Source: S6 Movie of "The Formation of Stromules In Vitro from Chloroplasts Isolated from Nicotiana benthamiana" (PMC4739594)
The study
Stromules are stroma-filled tubules seen extending from plastids in living plant cells. The authors isolate intact chloroplasts from Nicotiana benthamiana leaves, spin them onto a poly-L-lysine-coated coverslip in a perfusion chamber, and test how different plant extract fractions and treatments affect their shape.

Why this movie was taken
It tests the role of ATP in the extract. The concentrated extract was pre-treated with apyrase, which removes ATP, for 2 hours on ice; the chloroplasts themselves were not. Single merged confocal view: grey/white is Cerulean fused to NRIP1, marking the stroma; red is chlorophyll autofluorescence, marking thylakoids. White arrows were added by the authors to point out chloroplasts. The clock (min:s) runs from 00:00 to 19:55, 240 frames, about 5 s apart. In the matching figure the extract was added after 1 minute; probably the same here. Scale bar 30 µm by the movie caption, but 15 µm in the matching figure, so its length is uncertain.

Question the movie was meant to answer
Does the shape of the isolated chloroplasts change after apyrase-treated extract is added, and if so how, when and in which ones?

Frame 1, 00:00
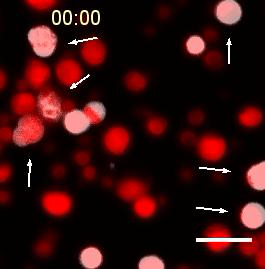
These chloroplasts have been taken out of the leaf cell, away from the cytoskeleton, ER and cytosol that surround them in life. Each intact one is a double envelope enclosing soluble stroma, marked by NRIP1-Cerulean, and thylakoids, marked by chlorophyll. In living cells the envelope can be drawn or pushed out into a stromule, which stroma fills while thylakoids stay behind. The experiment asks whether extract can still alter chloroplast shape once apyrase has broken down its ATP, as expected if ATP-dependent factors such as motors or kinases are not needed. The chloroplasts were not treated, so their own ATP could still contribute.

At time zero, probably before extract arrives, no stromules are visible. Several chloroplasts with stroma are smooth and round, with stroma and chlorophyll largely overlapping, so their envelopes are probably sealed. Others are not: one arrowed chloroplast is lobed, two in the left cluster are mottled or lopsided, and in their unarrowed neighbour the stroma bulges to one side of the thylakoids. These irregular shapes predate any response and may reflect isolation damage or swelling. Many bodies show only chlorophyll; they have probably lost their stroma through ruptured envelopes, though weak reporter expression or focus could also explain some.

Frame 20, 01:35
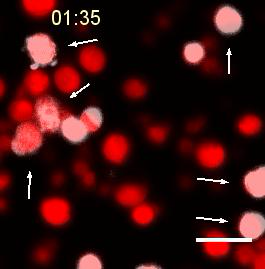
The lobed chloroplast in the upper left has begun pushing its envelope outward. Its edge was free of projections until 01:05; by 01:15 to 01:20 a knob and a smaller bump stand on its lower side, and by 01:35 there are two distinct knobs and a fainter one on its flank. They carry NRIP1-Cerulean with little or no chlorophyll, so stroma has flowed into them while thylakoids stayed behind, as in a stromule. They are still short and stubby, so calling them stromules would be premature.

The onset, 15 to 20 s after the probable extract addition, suggests that something surviving apyrase acts on the envelope, perhaps membrane-bending proteins. The chloroplasts' steady common drift also stops at about 00:55, which fits a disturbance of the bath then. Flow or an osmotic jolt therefore remains possible: in the authors' heat-treated-extract movie a chloroplast also raises two short points within seconds of a jolt at about 01:05.

The other arrowed chloroplasts show no clear projections. Several margins look fuzzier, and some chlorophyll-only bodies, which carry no detectable stroma, widen as well, so a focus shift or general swelling contributes. The unarrowed chloroplast with bulging stroma is essentially unchanged.

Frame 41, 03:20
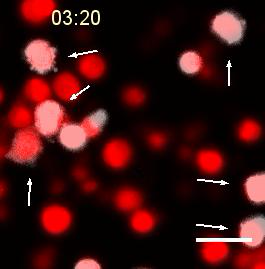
Several chloroplasts are now separating stroma from thylakoids, but only the narrow projections clearly report the envelope giving way. The upper-left chloroplast sprouted more stroma-filled knobs around its margin by 01:50, which changed from moment to moment without lengthening; by 03:20 few remain distinct. They have probably retracted, pinched off or left focus. The mottled chloroplast puts out a stroma bead on a short neck at its lower end, visible on and off from 02:10 to 03:00 and faint by 03:20, while its stroma signal evens out, perhaps through refocusing.

Broader changes are harder to read. The unarrowed neighbour's stroma cap about doubles in visible area while its visible thylakoids shrink, as an outflow of stroma or a tilt would both show. The small round chloroplast near the upper-right one also parts into a stroma-rich and a thylakoid-rich side from about 02:00, just as it shifts relative to its neighbours, so it has probably rolled. The lower-left chloroplast's stroma flares outward, and the upper-right and lowest arrowed ones gain one-sided stroma margins. Some of this widening is not specific to an envelope: several chlorophyll-only bodies also widened by roughly 15 to 30% in area between about 01:10 and 02:30, so focus or swelling contributes. None is yet a long, thin stromule.

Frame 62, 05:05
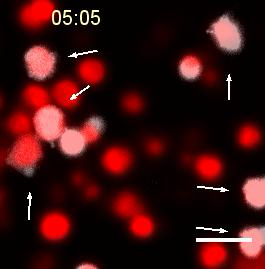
Some envelopes now throw out fine, stroma-filled projections that come and go within seconds. The upper-right chloroplast elongates and shows hair-thin threads at its upper end, first at 03:25, again around 03:40 to 03:55 and at 04:30 to 04:40, with none between; by 05:05 a short one stands on its side instead. They change from one 5-s frame to the next, so the threads are flexible and sweep through focus, or extend and retract very fast. They span about 2 to 3 µm if the bar is 15 µm. The mottled chloroplast's narrow projection is visible again from 03:40, ending in a bead on a thin neck, and persists to 05:05, so its fading at 03:20 was probably a loss of focus or a brief retraction.

Broad bulges diverge: the lower-left chloroplast's flare gains a distinct stroma knob from about 04:10, whereas the unarrowed neighbour's lobe shortens after 03:55 as its visible thylakoids widen again, which suits tilting or recoil. The right-edge arrowed chloroplast, smooth at first, draws out a pointed corner and a small knob around 04:05 to 04:35. The upper-left one keeps only small, changeable knobs.

Narrow, localized tubes fit membrane-bending or tethering factors that survive apyrase better than uniform swelling does, but residual or chloroplast-made ATP is not excluded.

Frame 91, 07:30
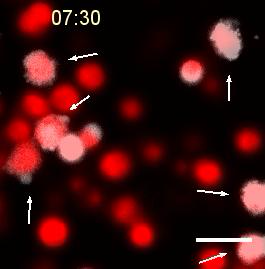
The envelope is now giving way at a second site on the mottled chloroplast. Its upper shoulder, smooth at 05:05, swells from about 05:55 and narrows by 07:05 to 07:30 into a small knob of stroma with little chlorophyll. Meanwhile its lower beaded projection fades after 06:45, by retraction, detachment or loss of focus. Its stroma also becomes patchy again, perhaps through redistribution or tilting.

The upper-right chloroplast keeps sending out fine threads: beaded ones stand at its upper end at 05:50, 06:15 and 06:55, about 2.5 to 3 µm long if the bar is 15 µm, each gone within 5 to 10 s. Free stroma-marked specks near it from 06:40 could be shed vesicles, but no pinching-off is visible. The lower-left chloroplast keeps its stroma knob throughout, so this protrusion is stable but barely lengthening. The unarrowed neighbour's stroma cap goes on shrinking while its thylakoids keep their regained width, so its earlier lobe was not a lasting outgrowth.

The smooth, round chloroplast touching the mottled one stays smooth-edged in the same bath. Localized envelope remodelling therefore fits better than general swelling for the knobs and threads, though pre-existing weak spots could also explain the selectivity. Removing extract ATP has not stopped short protrusions, but long stromules are still absent.

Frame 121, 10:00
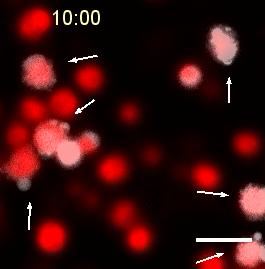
The lowest arrowed chloroplast now forms a discrete protrusion, having shown only a broad stroma margin before. Its upper edge carries a faint stroma haze at 07:55, a knob on a tapering base at 08:15 to 08:25 and a distinct bead by 08:45, which persists to 10:00. The bead contains NRIP1-Cerulean without visible chlorophyll and, having risen from that tapering base, was probably continuous with the body at first; whether a thin neck still joins them is not resolved. Formation within about a minute, followed by little extension, suggests that the envelope yields quickly at one spot and then stalls.

The lower-left knob and the mottled chloroplast's shoulder knob round up into similar beads and stay in place, and a fainter second lobe shows beside the shoulder knob by about 10:00. Membrane tension would favour such rounding where nothing pulls the tip onward, as the missing cytoskeleton would allow. The unarrowed neighbour's stroma cap has thinned to a crescent, so its stroma and thylakoids overlap again in this view. The upper-right chloroplast has only brief spikes and changing margin bumps, and the smooth chloroplast beside the mottled one remains round. New sites thus keep appearing minutes after the probable extract addition, which weakens a brief flow jolt as the sole cause, though slow blebbing remains possible.

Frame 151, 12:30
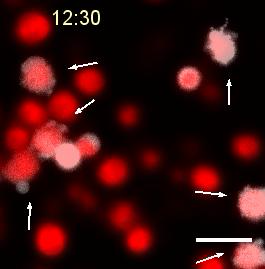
The upper-right chloroplast resumes throwing out thin, stroma-filled threads after a quieter spell. Short spikes stand on its upper edge at 10:20 and 10:45, and beaded threads about 3 µm long, if the bar is 15 µm, appear at 12:05, 12:20 and 12:30, with little or nothing at 12:10, 12:15 and 12:25. They match those seen around 06:15 and 06:55 in length and carry no visible chlorophyll. A structure that is there in one frame and missing 5 s later is more likely a flexible tube swinging through focus, or a very quick extension and retraction, than one steadily growing tube. The beading suits a narrow membrane tube under tension with no cytoskeleton to hold it; a chain of shed vesicles would look similar.

The mottled chloroplast's second lobe now stands out beside its shoulder knob, and the upper-left one again shows small marginal knobs. Focus shifts abruptly at about 11:15, when most bodies, including several chlorophyll-only ones, broaden together, so these were sharpened more than newly formed. The lower-left bead persists without lengthening; that on the lowest chloroplast dims at the same focus shift. The smooth chloroplast in the cluster stays round.

Recurrent, selective tubulation suggests that envelope remodelling can continue with extract ATP depleted, although the chloroplasts' own ATP or slow membrane damage could contribute.

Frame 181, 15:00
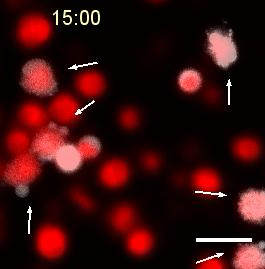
The system has settled into two behaviours: blunt protrusions that persist and fine ones that keep remodelling. The mottled chloroplast holds both stroma knobs on its shoulder throughout, so they are lasting outgrowths of the envelope and not passing focus artefacts, yet neither lengthens. The lower-left chloroplast's bead also stays put.

The upper-right chloroplast raises a beaded thread at 12:50, little by 13:30 to 13:50, and looped or beaded projections again at 14:05 to 14:15 and 14:30 to 14:35. At 15:00 only short spikes and a faint speck beyond the edge remain. Repeated extension and retraction would fit, as would waving through the focal plane or vesicle shedding; tubes of about 3 µm, if the bar is 15 µm, are made but not sustained.

The upper-left chloroplast still has only small, changing bumps, and the smooth one in the cluster stays round. Apyrase-treated extract thus accompanies initiation in some chloroplasts but little elongation. Loss of extract ATP need not be the reason: in the authors' untreated-extract movie the projections are also short and spiky. In living cells stromules extend along microtubules and are anchored by actin (PMC5815851), and both supports are probably missing here.

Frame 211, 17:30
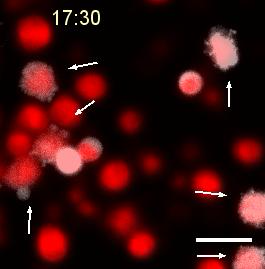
The upper-right chloroplast is now at its most active, raising one thin thread after another without keeping any. Beaded threads stand on its upper edge at 15:50, 16:10, 16:45 and 17:10 to 17:20, as long as or longer than earlier ones, at about 3 to 3.5 µm if the bar is 15 µm, and by 17:30 only a fringe of short projections is left. The last of these stays visible for 10 to 15 s, so at least some threads outlive a single frame. Starting at many sites without holding length is what one might expect if the envelope bends easily but nothing pulls or anchors the tubes.

The mottled chloroplast retains both shoulder knobs and adds a short pointed projection on its outer flank from about 15:20. A small stroma bead shows at its lower side at 15:25 and again from about 17:00, so that earlier site may be active again. Its body loses stroma signal relative to chlorophyll, which suggests slow leakage or a change in depth. The right-edge chloroplast, with a rough margin, shows brief fine spikes. The lower-left bead persists, while the lowest chloroplast's bead slides to the edge of the imaged field and is lost there.

The smooth chloroplast in the cluster and the small round one near the upper-right chloroplast form no protrusions, so the response is still selective. Extract ATP seems dispensable for short protrusions, but slow envelope damage is not excluded.

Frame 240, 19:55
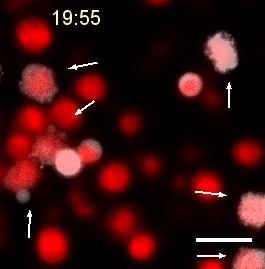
The envelopes end the movie still flexible at small scale, with no long stromule formed. The upper-right chloroplast raises further beaded threads at 18:00 and 18:25, and one at 19:00 to 19:10 that stays visible for 10 s or more while it bends over. A small looped projection follows at 19:50, and by 19:55 only a scalloped margin is left; retraction, shedding or movement out of focus would all fit. The upper-left chloroplast again shows only passing marginal knobs.

Older outgrowths have not lengthened. The lower-left bead stays beside its chloroplast as a compact sphere, and the mottled chloroplast keeps its shoulder knobs, though faint. A tiny stroma bead at the mottled one's lower side is now present almost continuously, at times on a short neck, so this earlier site is holding a protrusion. Its body keeps losing stroma signal while its chlorophyll does not fall correspondingly, and the lower-left bead stays bright, so leakage fits better than bleaching. Membrane tension probably rounds these beads, and some may now be pinched off.

The smooth chloroplast in the cluster never protrudes. Apyrase-treated extract is thus followed by selective, short protrusions, consistent with initiation not needing extract ATP. The untreated-extract movie shows similarly short ones and the heat-treated one shows no recurring threads, but these are single, unmatched movies, and neither the cause nor any loss of elongation can be assigned.

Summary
Each isolated chloroplast is a double envelope around stroma and thylakoids. Where the envelope yields, stroma (NRIP1-Cerulean) flows out while thylakoids (chlorophyll) stay behind. At 00:00 no stromules are visible, though some chloroplasts are already irregular. From about 01:15, some 15 to 20 s after the probable extract addition, the upper-left chloroplast raises short knobs. By 03:20 several others look wider or one-sided, but several chlorophyll-only bodies widen too, so focus, swelling or tilting contributes; the unarrowed neighbour's stroma lobe grows, then shrinks to a crescent. The mottled chloroplast extends a beaded projection from 02:10 and forms shoulder knobs from about 07:05. The lower-left chloroplast gains a lasting stroma bead, and the lowest one forms a bead by 08:45. The upper-right chloroplast elongates and, from 03:25 to the end, repeatedly shows thin beaded threads, mostly visible for 5 to 15 s and up to about 3.5 µm long if the bar is 15 µm (twice that if 30 µm). None becomes a long stromule. Membrane-bending factors could start them, with the microtubules and actin that extend and anchor stromules in cells (PMC5815851) probably absent; this is inference.

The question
Yes, shape changes after the probable addition, in some chloroplasts only. Short knobs start at 01:15 to 01:35, fine threads at 03:25, and stroma beads between about 04:10 and 08:45; threads recur to 19:50. The arrowed chloroplasts change to different degrees, the right-edge one mainly by roughening its margin, while the smooth chloroplast in the cluster stays round to 19:55. The movie answers the descriptive question fairly clearly but the role of ATP only partly. Short protrusions form despite apyrase treatment, and those in the authors' untreated-extract movie are no longer, so the shortness here is not evidence for an ATP requirement. In the heat-treated-extract movie one chloroplast raises two short points just after the field jolts, but they smooth out over minutes and no recurring threads appear, so the first knobs could be partly mechanical while the threads are harder to explain that way. Residual or chloroplast-made ATP, osmotic change and damage remain possible. ATP depletion is not measured, and buffer-only and apyrase-only controls are absent.

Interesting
1. The lower-left bead stays beside its chloroplast from 05:45 to 19:55 as both drift, widening slightly and keeping its stroma brightness. An unresolved stroma-filled neck could tether it, or a detached, sealed vesicle could be stuck there. I am confident that it is held, but not that it is continuous. Photobleaching the bead would test this: recovery from the body would show a connection.

2. Neighbouring chloroplasts in one bath differ: the mottled one protrudes while the smooth one touching it does not. Envelope tension, age or isolation damage could set competence. The contrast is clear, but its cause is not. Scoring import competence or envelope integrity before adding extract would test it.

3. The mottled and upper-left chloroplasts lose stroma relative to chlorophyll: the mottled body falls by about 40% between 12:30 and 19:55 and the upper-left one by about a third from 07:30, with their chlorophyll unchanged between those times. The lower-left bead keeps its brightness, so bleaching is unlikely and slow leakage from the protruding bodies fits; a change in depth could still contribute. The smooth neighbour is too bright on the display to tell. Confidence is moderate. Z-stacks with a second stroma marker and a no-extract control would test it.

